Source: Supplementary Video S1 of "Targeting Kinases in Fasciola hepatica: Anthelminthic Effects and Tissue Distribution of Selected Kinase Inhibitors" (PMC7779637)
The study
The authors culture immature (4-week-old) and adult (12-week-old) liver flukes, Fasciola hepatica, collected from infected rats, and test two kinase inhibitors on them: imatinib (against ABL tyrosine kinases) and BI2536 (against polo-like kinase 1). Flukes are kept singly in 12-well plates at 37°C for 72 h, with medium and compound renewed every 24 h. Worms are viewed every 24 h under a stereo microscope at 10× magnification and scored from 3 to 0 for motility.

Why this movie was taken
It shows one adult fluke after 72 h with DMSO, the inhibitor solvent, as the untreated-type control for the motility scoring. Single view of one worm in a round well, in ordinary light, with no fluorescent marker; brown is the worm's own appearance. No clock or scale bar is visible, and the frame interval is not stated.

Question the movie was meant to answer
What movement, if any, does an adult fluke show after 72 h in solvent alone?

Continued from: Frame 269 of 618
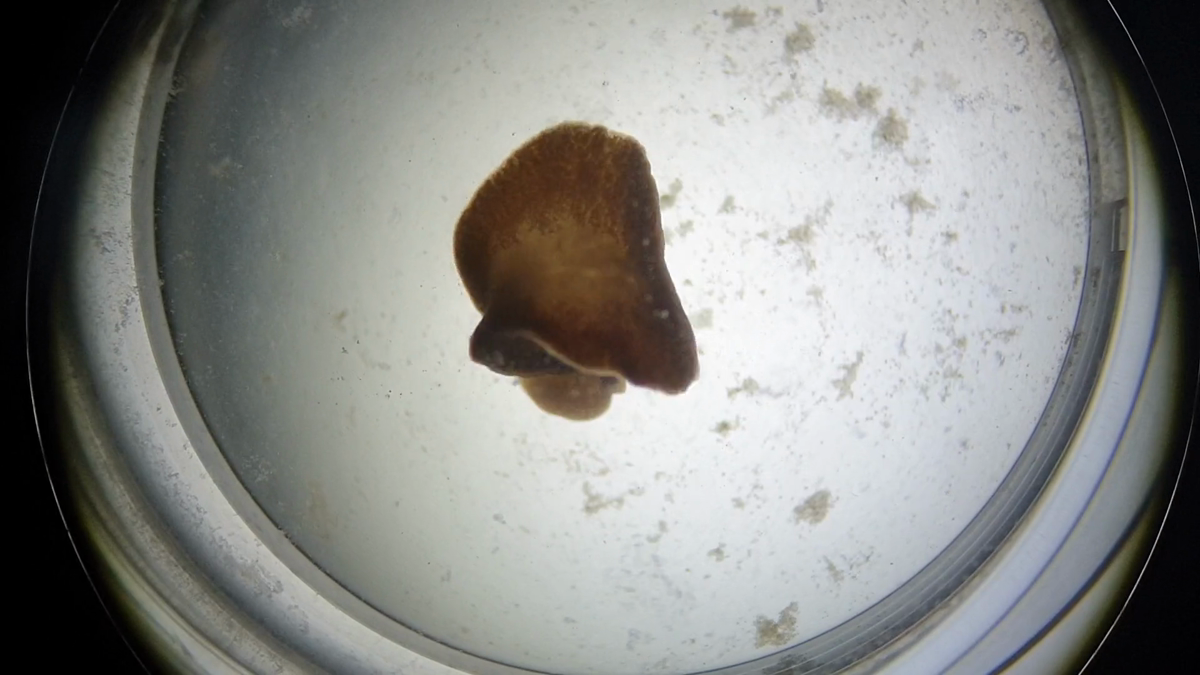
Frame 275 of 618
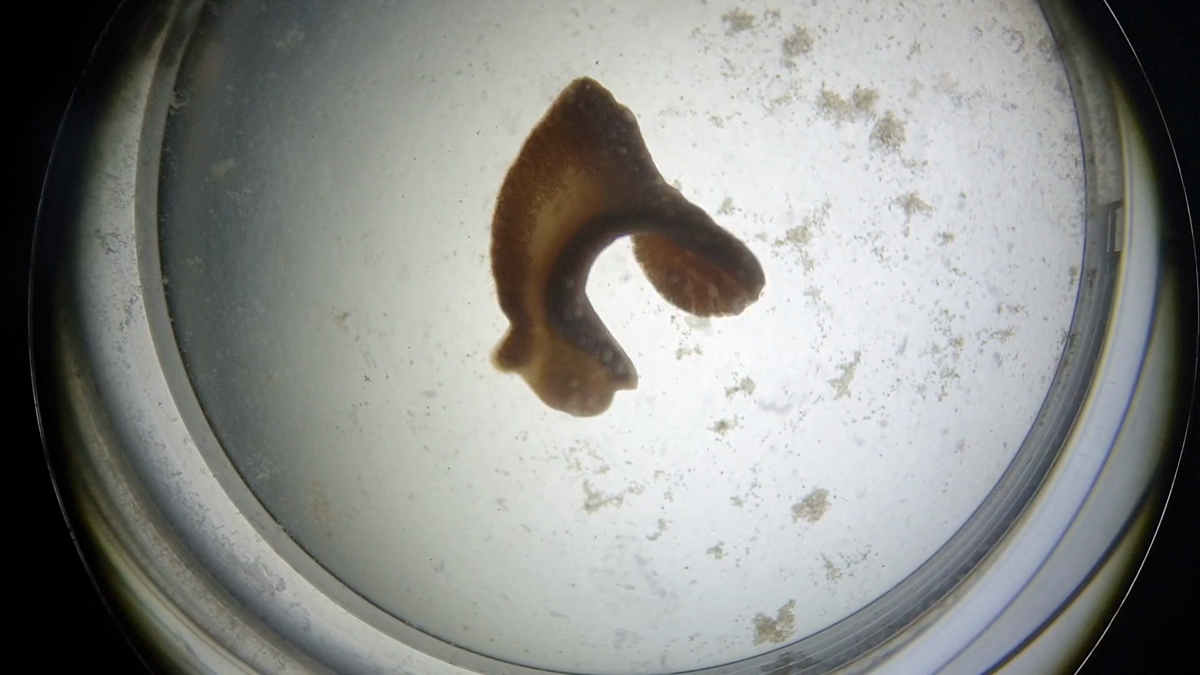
The fluke now comes out of its fold by opening sideways, turning a face-to-face bend into a C-shaped bend along one flank. A gap opens between the hind flap and the front end and deepens quickly; the later widening is slower. The hind lobe swings away from the front, while the far folded edge draws out to a blunt point and the outer flank lengthens. Probably longitudinal muscle holds the inner flank short as the outer flank yields and the fold-forming contraction relaxes; recoil may help the fast start.

The dark inner margin, continuous from the forebody into the bend, is probably rolled or standing on edge. The hind lobe twists open to show its striped vitelline face but stays turned back, so the fold is only partly undone.

The pale front lobe still holds its place, keeping anchorage plausible. A small stalked lobe emerges beside it, either a shoulder fold or part of the cone.

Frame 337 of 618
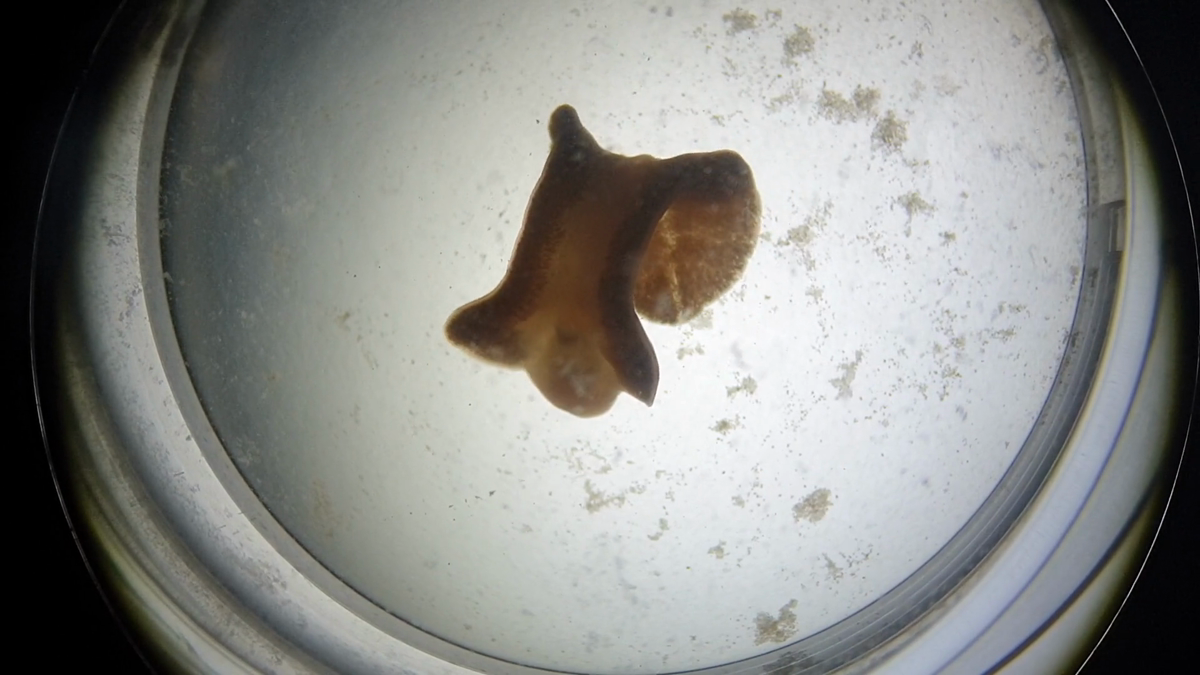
The fluke stops unfolding and settles into a slow shortening and broadening of its forebody, after one last quick movement in which the hind lobe spreads into a fan and fills most of the C-shaped gap. The hind body is still turned back beside the forebody, showing its opposite face.

From there the forebody shortens by about a tenth while its shoulders spread by about a third. One reaches outward as a thick lobe and the other sharpens to a point. Longitudinal contraction in the forebody would explain the shortening. The dark lobes at the shoulders are probably shaped by rolling of the margins, perhaps with some parenchyma displaced sideways. At the bend, the blunt point narrows into a finger and then a small knob, probably a pinched or rolled margin.

The pale line in the fan now runs clearly to its free striped edge, strengthening the excretory canal reading and marking the probable hind tip. The pale front lobe still stays put, so anchorage remains plausible.

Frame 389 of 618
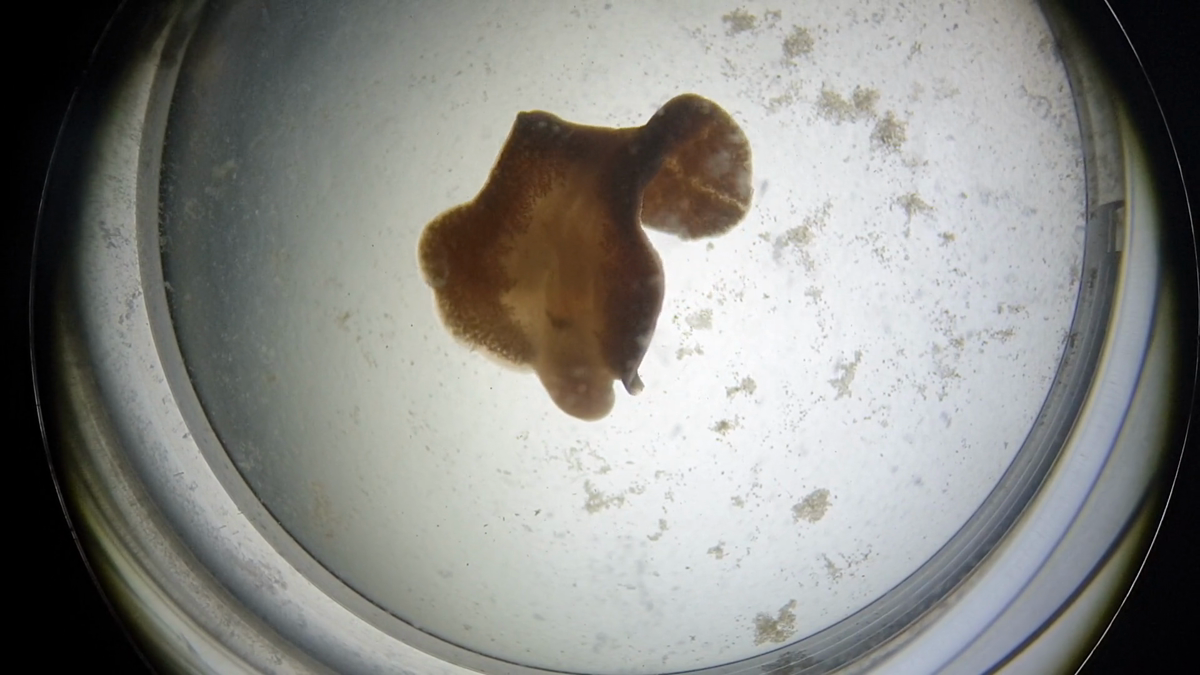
The fluke flattens its forebody and swings its hind body further away from the front, so the slow shortening and broadening has given way to unrolling. The thick outer shoulder opens into a broad flap bordered by granular vitellaria, and the mid-forebody roughly doubles in width while its length hardly falls. The visible area grows by about a fifth, pointing mainly to relaxing margins, perhaps with dorsoventral muscle thinning the body. The finger at the bend also melts into the spreading edge, supporting a rolled margin there. The opposite shoulder still ends in a small, tightly pinched tag.

The excretory line in the hind lobe turns by roughly 60 degrees, so the probable hind tip now points sideways and the C-shaped bend is opening. Movement is slight at first, then faster. The front lobe narrows but holds its place. So does the dark spot behind it, probably the egg-filled uterus, which shows that the tissue just behind the cone stays still too.

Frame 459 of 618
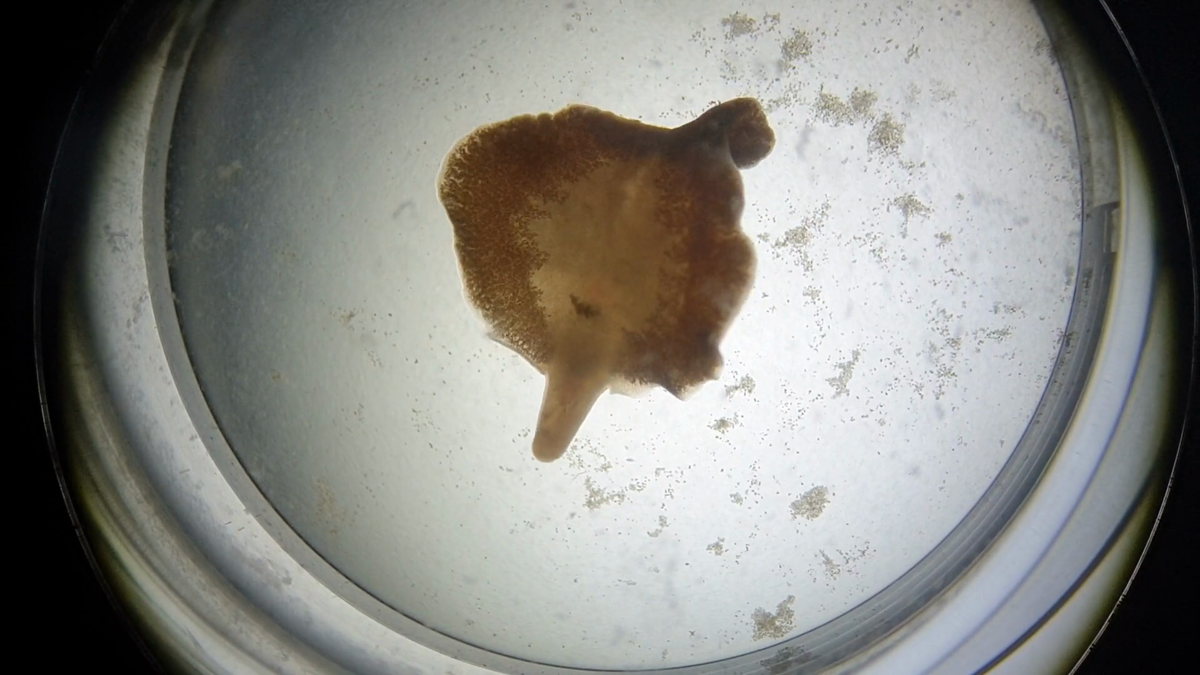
The fluke pushes out its cephalic cone as a probing organ while its forebody keeps flattening. The blunt front lobe roughly doubles in length, thins to about half its width and bends toward the broader flank, consistent with circular contraction, longitudinal relaxation and slightly stronger longitudinal pull on that flank. Its tip now advances past the egg-like clumps, so any grip there has been released or never existed.

The forebody widens by about a quarter as its margins unroll, and the pinched shoulder tag opens into a thin, frilled edge. Behind the cone, the dark spot lengthens by roughly a quarter and shifts by about its own length, so the probable uterus is stretched with the spreading tissue; its sharper branching comes partly from a change of focus.

The hind lobe shrinks to less than half its breadth, fastest at the end, and its excretory line fades. A pale streak, probably the same canal, meanwhile becomes visible in the flat body and points toward the lobe. Hind tissue is therefore probably feeding back through the crease into the flat body, while the remaining lobe curls or twists edge-on.

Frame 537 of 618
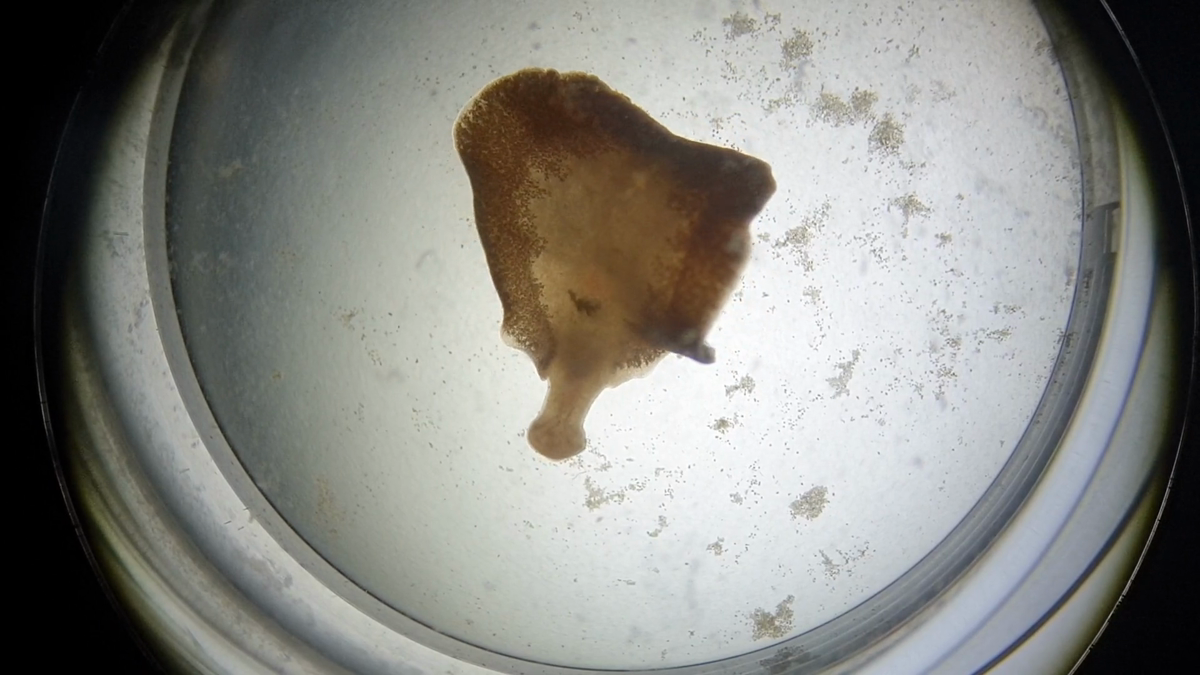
The fluke stops probing and stretches backward from a front end that now stays put. The cone's tip swells from a narrow finger into a knob nearly twice as wide, with a neck behind it, but holds its place among the egg-like clumps. Circular contraction in the neck probably pushes parenchyma into the tip, and longitudinal shortening there may help. The tip may also be gripping again with the oral sucker, although no opening is resolved.

The hind lobe retracts quickly at first and merges into a blunt corner, and the flat body briefly reaches its greatest spread of this interval. It then narrows: the far margin steadily moves away from the cone, lengthening the fluke by about a tenth, while the flank straightens and the body slims behind the cone. Circular contraction and longitudinal relaxation there would explain this. The dark spot, probably the uterus, holds its position, so the forebody around it stays still too.

The dark band at the blunt corner suggests doubled tissue, so the end of the lobe is probably rolled or tucked under. Both shoulders curl again, one into a small, dark tag, so the margins have not simply kept relaxing.

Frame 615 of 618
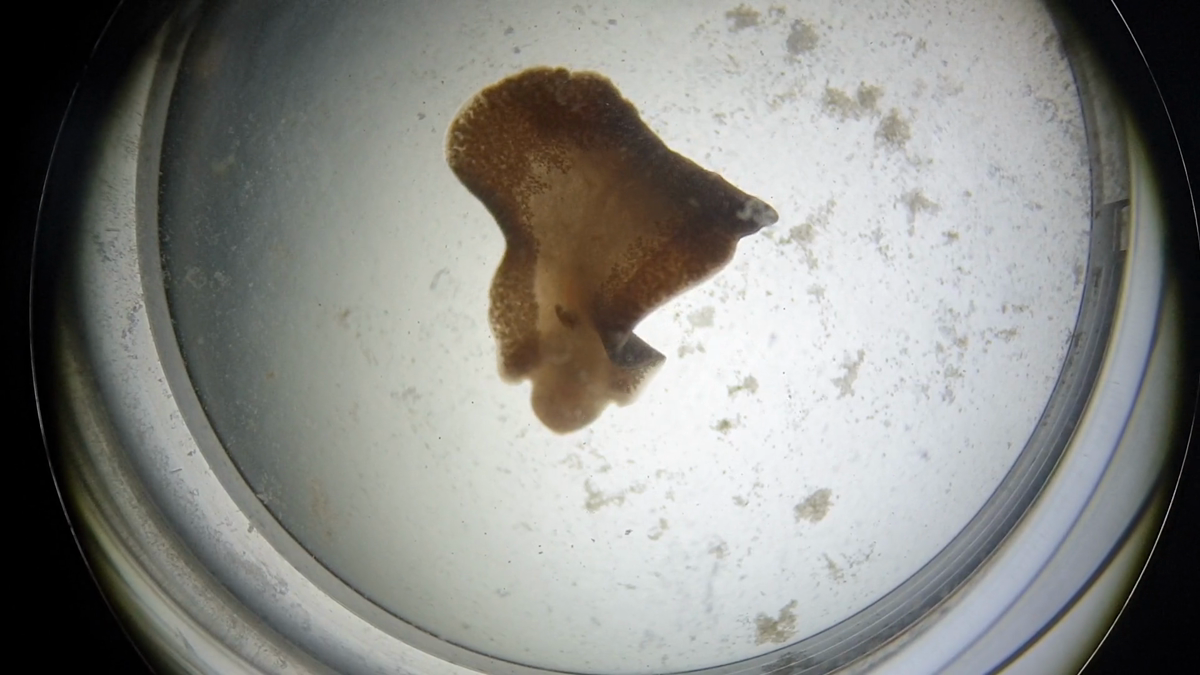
The fluke reverses its backward stretch by pulling the cephalic cone in, so the front end can shorten while the hind body stays extended. The slender neck thickens and disappears, and the tip broadens and withdraws, while the far margin barely moves. Longitudinal muscle probably shortens the cone as circular muscle at the neck yields. The tip's withdrawal past the egg-like clumps means any grip there has slipped or let go.

One flank first hollows into a shallow waist. Late and faster, the forebody behind the cone narrows by about a fifth to a quarter, mainly because the opposite flank, which carries the dark tag, draws in. The shoulder below the waist spreads forward beside the cone as a flap, and the dark tag opens into a folded pocket. Circular contraction may contribute, but the new crease points to folding as well. The dark spot shortens by about a fifth and shifts slightly toward the cone, so the probable uterus is squeezed along with the tissue around it.

Across the movie, this fluke after 72 h in solvent bends, squeezes, folds and probes vigorously, without clear net crawling.

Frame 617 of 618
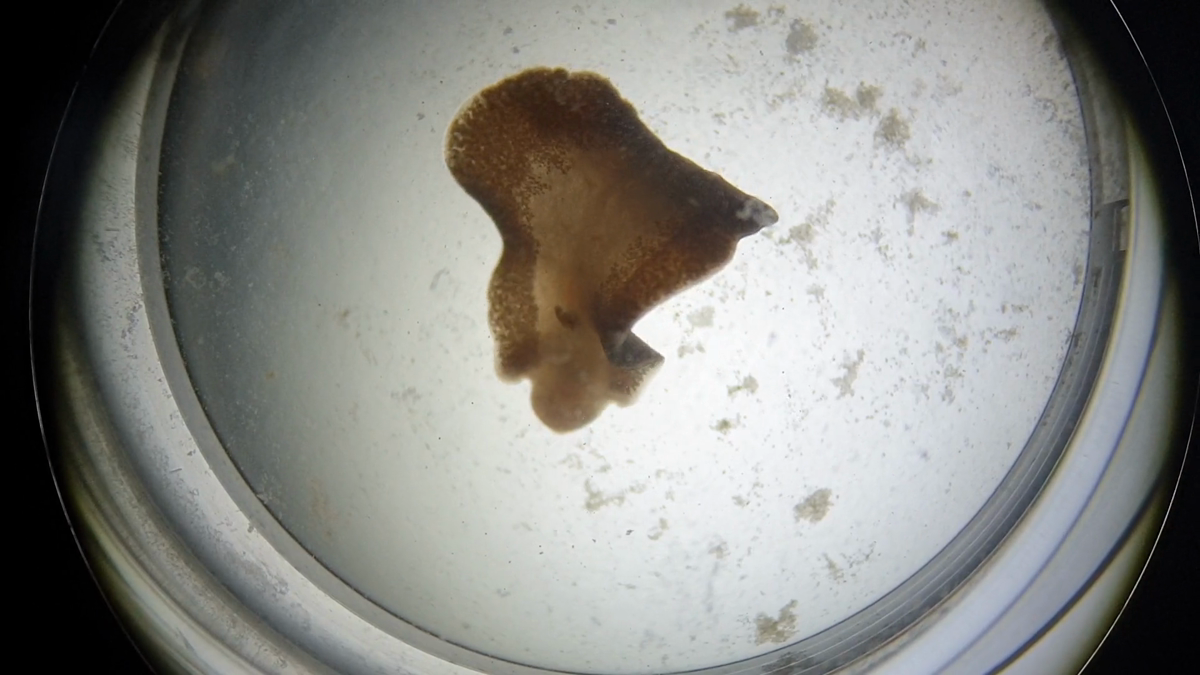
The fluke does not visibly change posture over these last two frames: the withdrawn cone, the pinched forebody, the folded pocket beside it and the compact dark spot all keep their shape and their place among the egg-like clumps. Muscle tension, a brief pause or a slow phase of movement would all look the same over so short an interval, so this stillness is not evidence of fatigue or lost motility. The forebody's recent narrowing has not reversed by the end of the movie.

The answer to the movie's question therefore rests on the earlier sequence, in which this one adult fluke bent, folded, narrowed and extended its cone after 72 h in DMSO. Its neuromuscular system was clearly still working, a useful baseline for scoring inhibitor-treated worms, although a single worm cannot show how much control flukes vary.

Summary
The adult fluke moves by setting circular, longitudinal and probably dorsoventral muscle against soft parenchyma, with no skeleton. Muscle action here is inferred from shape. The frame interval is unknown, so times are frame numbers. The fluke first swings around its nearly still front knob (1–23), narrows and curls, losing about half its visible area (to about 85), reopens (to 129), then draws the neck into a slender stalk (to 187). It swings again at the neck (to 209). The hind body then folds forward over the front, quickening until it covers the knob (209–263), probably through stronger longitudinal contraction along one face. It backs out while swinging round the front, and opens sideways into a C-shaped bend (263–275), which slows while the forebody shortens and broadens (to 337). The forebody then unrolls as the hind lobe turns outward (to 389). The cone probes forward (to 459) as the hind lobe feeds back into the flat body, which is broadly spread near 473. The body then stretches backward (to 537), and the cone withdraws as the forebody pinches (to 615). Posture is unchanged at 617.

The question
The movie clearly shows that this adult fluke moves vigorously after the stated 72 h in solvent. It swings (1–23, 187–209), squeezes and relaxes (23–129), folds almost double and partly reopens (209–275), and extends and withdraws its cone (389–615). The egg-like clumps stay in place, so a current or plate movement does not explain this. There is no clear net crawling: the body turns, but the front end finishes close to where it began. Frames 187, 263 and 389 show the range best. By contrast, the imatinib-treated worm in the paper's other movie keeps a flat outline and only slightly reshapes its cone and margins. The movie cannot give speeds without a time scale, show variation among worms, or exclude a mild solvent effect without an untreated worm. The 72 h exposure comes from the background.

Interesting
First, the front end acts as a pivot through much of the movie, including frames 1–187, and the front lobe reappears in nearly the same place after the fold (269–389). This could mean intermittent sucker grip, though friction could also hold it; the cone slides at 389–459 and 537–615. Confidence is moderate for the pivot, low for the sucker. Filming from below, or comparing non-stick surfaces, would test it.

Second, particles of about egg size (roughly 0.1 mm, scaled to a standard well) are scattered and clumped across the well, and the branched dark spot behind the cone lies where the egg-filled uterus coils forward in this species (PMC4584266). The fluke may have shed eggs in culture, but laying is not seen and gut material could contribute. Confidence is moderate for both. High-magnification counts at each medium change and uterine staining would test this.

Third, the hind body folds while the front stays still (209–255), and margins roll separately. This suggests regional motor control, although passive folding could help. Confidence is moderate. Timed tracking with local muscle recordings, or local nerve-cord cuts, would test it.

